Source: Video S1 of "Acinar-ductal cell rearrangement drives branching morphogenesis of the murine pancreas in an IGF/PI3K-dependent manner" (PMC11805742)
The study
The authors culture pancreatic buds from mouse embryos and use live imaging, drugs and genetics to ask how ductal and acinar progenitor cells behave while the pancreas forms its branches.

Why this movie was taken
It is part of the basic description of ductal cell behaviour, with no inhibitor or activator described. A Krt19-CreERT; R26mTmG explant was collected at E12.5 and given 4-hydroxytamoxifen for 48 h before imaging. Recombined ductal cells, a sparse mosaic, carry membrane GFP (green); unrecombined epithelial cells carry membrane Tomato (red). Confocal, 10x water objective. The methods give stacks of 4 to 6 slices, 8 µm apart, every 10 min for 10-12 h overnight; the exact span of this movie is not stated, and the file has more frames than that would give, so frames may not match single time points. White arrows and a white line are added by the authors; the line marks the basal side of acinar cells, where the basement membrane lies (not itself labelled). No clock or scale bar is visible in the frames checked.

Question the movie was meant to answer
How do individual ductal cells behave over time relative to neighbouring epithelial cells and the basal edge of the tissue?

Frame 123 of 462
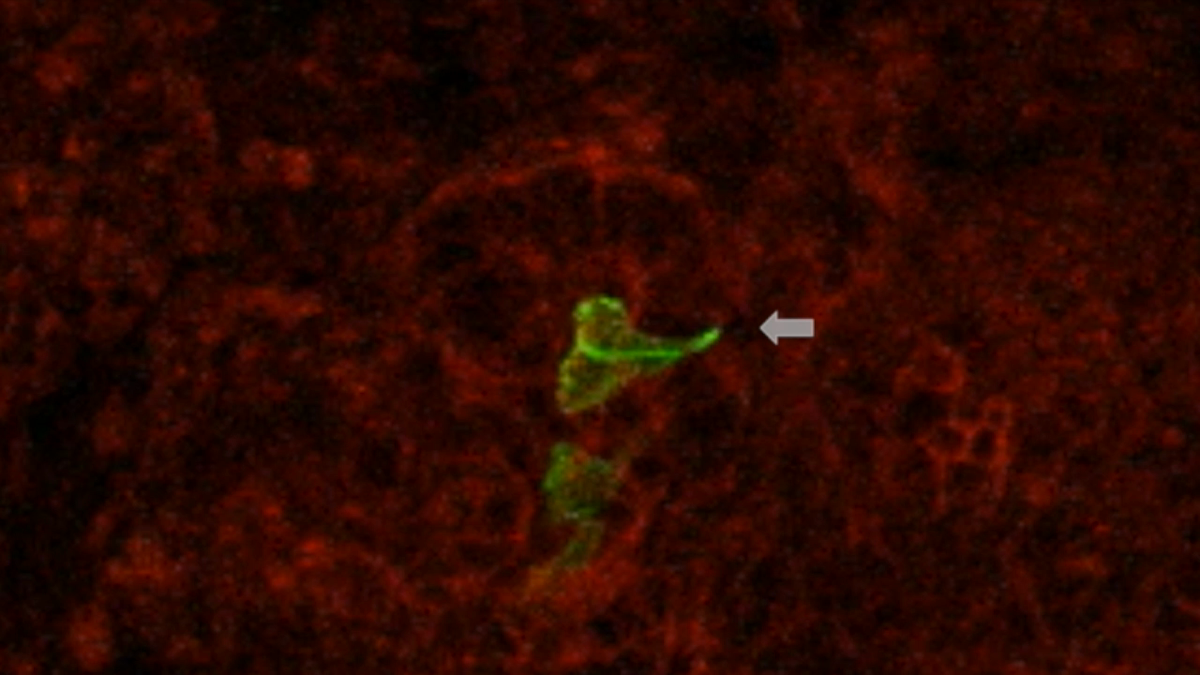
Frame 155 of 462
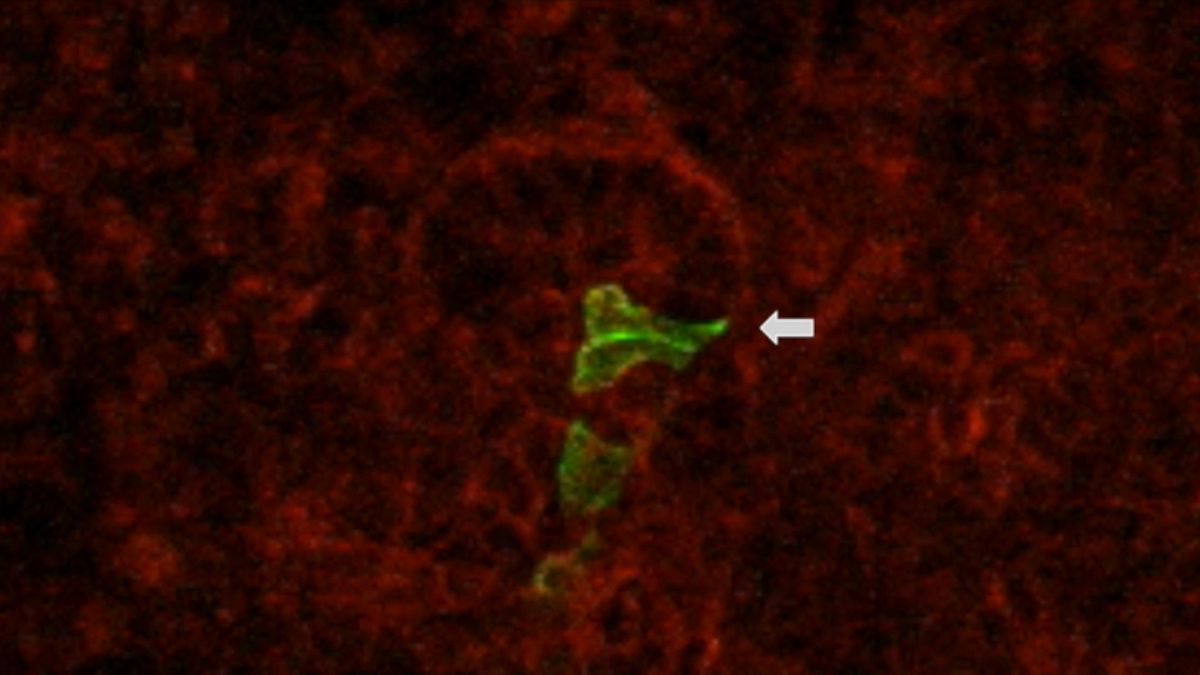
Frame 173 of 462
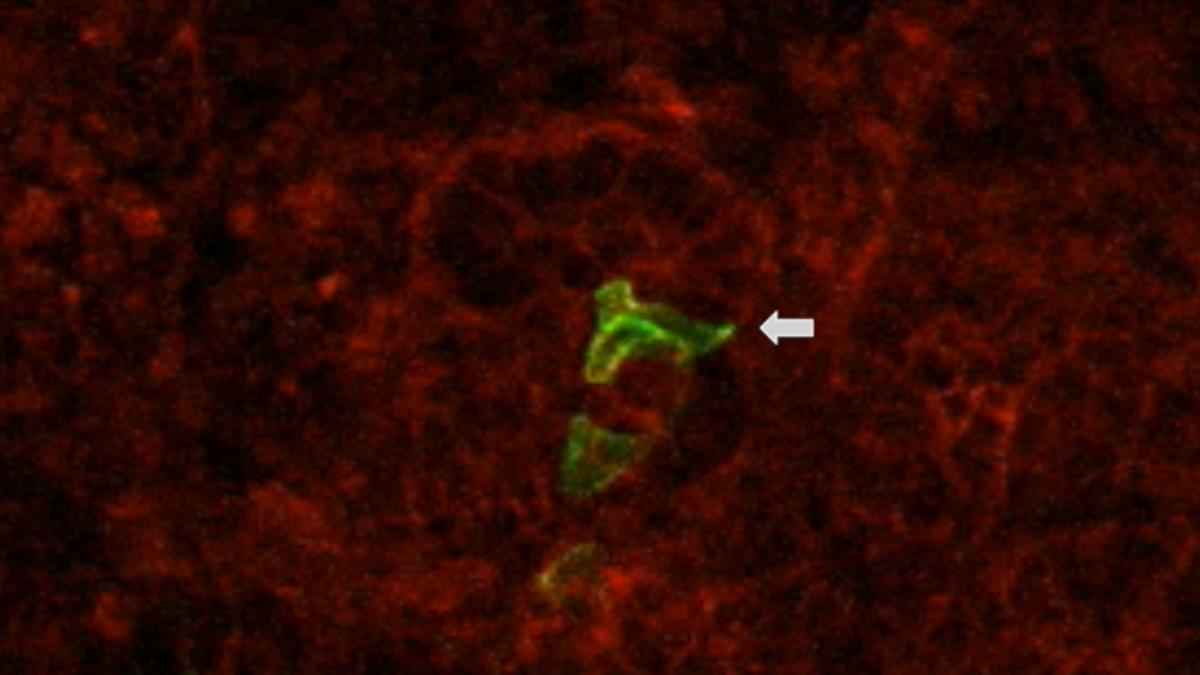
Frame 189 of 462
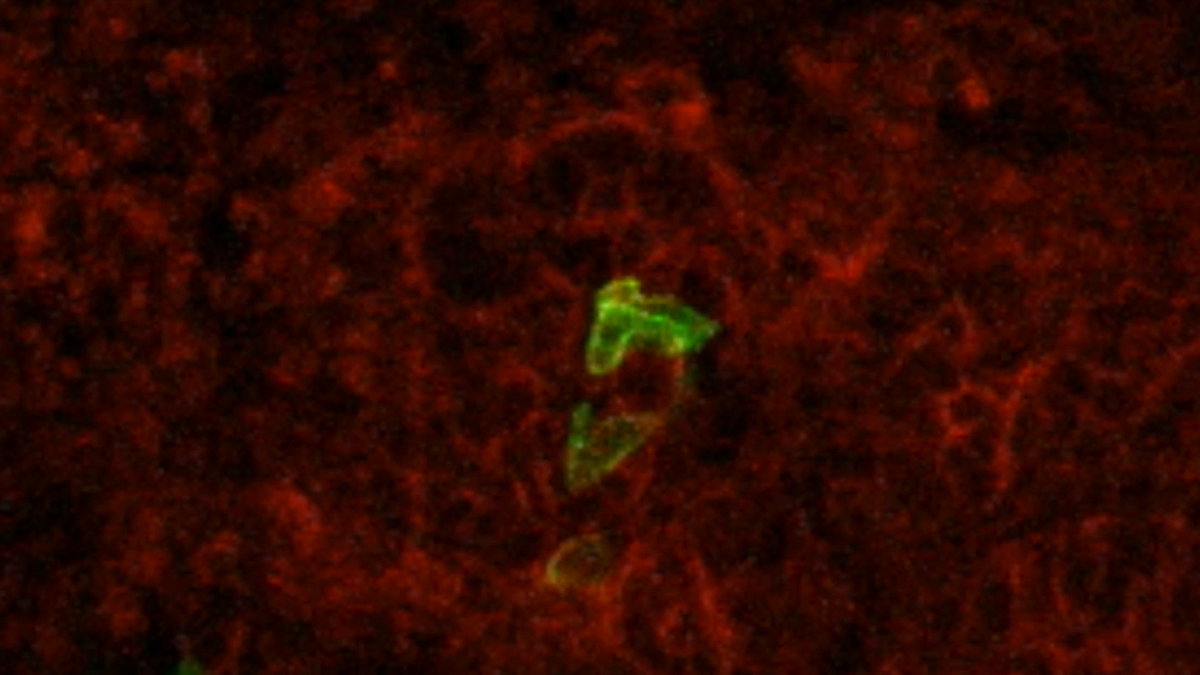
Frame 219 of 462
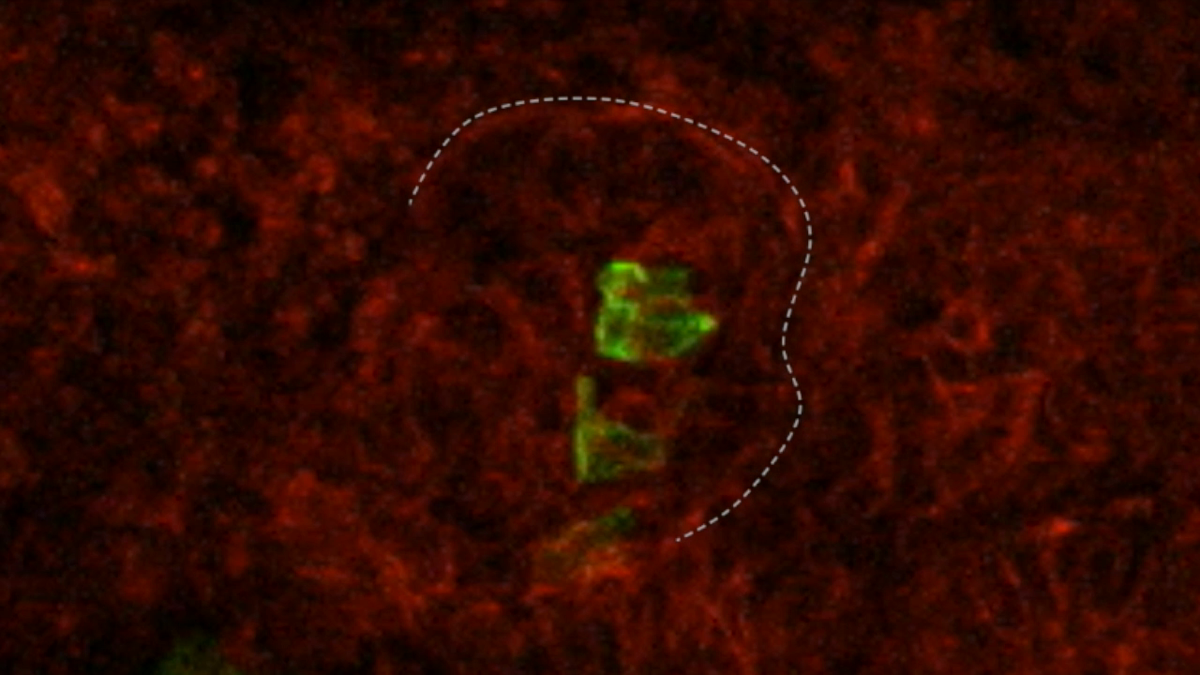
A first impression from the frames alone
Repeated ductal reaching toward the flank comes before a visible notch between acinar lobes. Seen: the pair's process lies just inside the flank (119-172) and withdraws (185-224). Later tips point to the same side (264-369, 396-422). By 435-462 a Tomato-positive arc outlines a lower lobe, its upper end close to the pair's final tip. Inference: a ductal cell inserting between acinar cells could split a rounded tip into two lobes, by separating acinar neighbours and bringing a less cohesive or more contractile cell to the basement membrane. Cleft formation would then be cell rearrangement from inside, not only matrix pushing inward. Caveats: the line was redrawn as a notch before the tissue changed. Relative to the trailing ductal cell, the notch lies nearer than the earlier held tip did, so it may not be the same piece of tissue. The ductal cells could also be following a cleft already opening.

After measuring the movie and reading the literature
Duct cell reaches outward before a lobe notches
In one lobe of a cultured embryonic mouse pancreas, one pair of duct cells repeatedly reaches toward the edge where a notch is later drawn; the source paper already reports this, and this movie alone does not show that the reach makes the notch.

The tests that would decide whether a duct cell splits a lobe cannot be run here: the basement membrane is unlabelled, most duct cells are unlabelled, and there is one lobe. What follows rests on 1 ductal pair and 1 notch, in 38 separate images.

The reaching is real. The pair lengthens from 67-103 px to 144-157 px at time points 11-15, stays out about 50 min, then shortens to 119-127 px. Later extensions at 27-29 and 33-35 are smaller. From point 9 on, its longest side faces the flank in 30 of 30 images, against 0 of 8 before. Most of its travel is shared with the red tissue, so these are shape changes and not drift.

The notch is less secure. A lower-lobe arc ranks at the 80th to 100th percentile of random windows in the last four images, but also at the 90th and 97th at points 22-23. The authors' line is concave at point 4 with the tip 80 px away, nearly smooth at 32-35, and sharply notched at 36, so its depth follows redrawing. Three measurements go against a direct pull: the drawn flank does not move in when the first process withdraws, the pair is shortest toward the flank in the period when the notch is drawn, and the final drawn notch lies about 7 µm from its nearest edge (scale by eye).

Other movies do not settle the order. Thin ductal processes recur in 1 of 5 (Video S7). In Video S3 a shallow notch is present in the first frames shown and deepens, with no ductal label.

The source paper already makes this its central claim. It describes contact, retraction and pulling, counts protruding cells, and says that the first protrusion in this movie fails and the second makes a cleft. Fig. 1A shows the second event. Its evidence for cause is fixed tissue with a duct cell under each cleft, plus ROCK inhibition and collagenase, which act on all tissues. Under LY294002 ductal pMyo falls while protrusions persist and clefts increase, which does not sit easily with pulling by contraction. The nearest other paper opened is on mammary bifurcation, where protrusions point to a nascent cleft.

Verdict: observation partly confirmed; cause cannot be told from this movie; nothing new beyond caveats. Whether duct cells start a cleft or deepen one already placed stays open; the paper also leaves cleft-site positioning unresolved.

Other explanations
1. Ductal cells follow a cleft already opening (about 25%). For: line concave at tp4 with the tip 80 px short; arc-like signal at tp22-23; in Video S3 a shallow notch is present in the first frames shown and deepens before a bright red cell stands out at its base. Against: the early red channel is too poor to show true concavity; the tp22-23 arc is brief; it still follows the first reach; ductal cells unlabelled in S3.
2. Outside constriction or acinar self-folding (about 15%). For: in S3 cleft actin looks continuous with mesenchyme (by eye); known for salivary gland (discussed in the source). ROCK inhibition and collagenase act on every tissue and do not choose. Against: a ductal cell beneath each cleft the paper examined.
3. Focus or drift revealing another plane or lobe (about 10%). For: about 200 px of shift, background red up from 43 to 64, new green cells entering. Against: the same ductal cells stay in order and most motion is shared with the red tissue.

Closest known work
Nearest: PMC11805742 (opened; the source): same movie, sequence and mechanism; nothing is left as new except caveats about the drawn line and the gap. PMC10112963 (opened, passages): mammary organoids, cells orient protrusions toward a nascent bifurcation cleft, with TGF-beta control; differs in organ and makes no claim of ductal pulling in the passages read. PMC3836695 (not opened, abstract start only): salivary cleft progression model. PMC5954160 (not opened, abstract start only): salivary clefts by growth-driven buckling, a rival mechanism. PMC6085117 (not opened, abstract start only): clonal tracing of pancreatic duct bifurcation.

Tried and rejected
First segmentation lost the pair after tp15; replaced by tracking. Nearest pair-to-line distances discarded because bright GFP pixels passed as line; only notch coordinates kept. Reading early concavity from red alone failed for contrast. My first reading that the lower arc was plainly present from tp22 was narrowed after a random-window control. Video S7 cannot serve as a clefting control: no acinar outline is resolved.

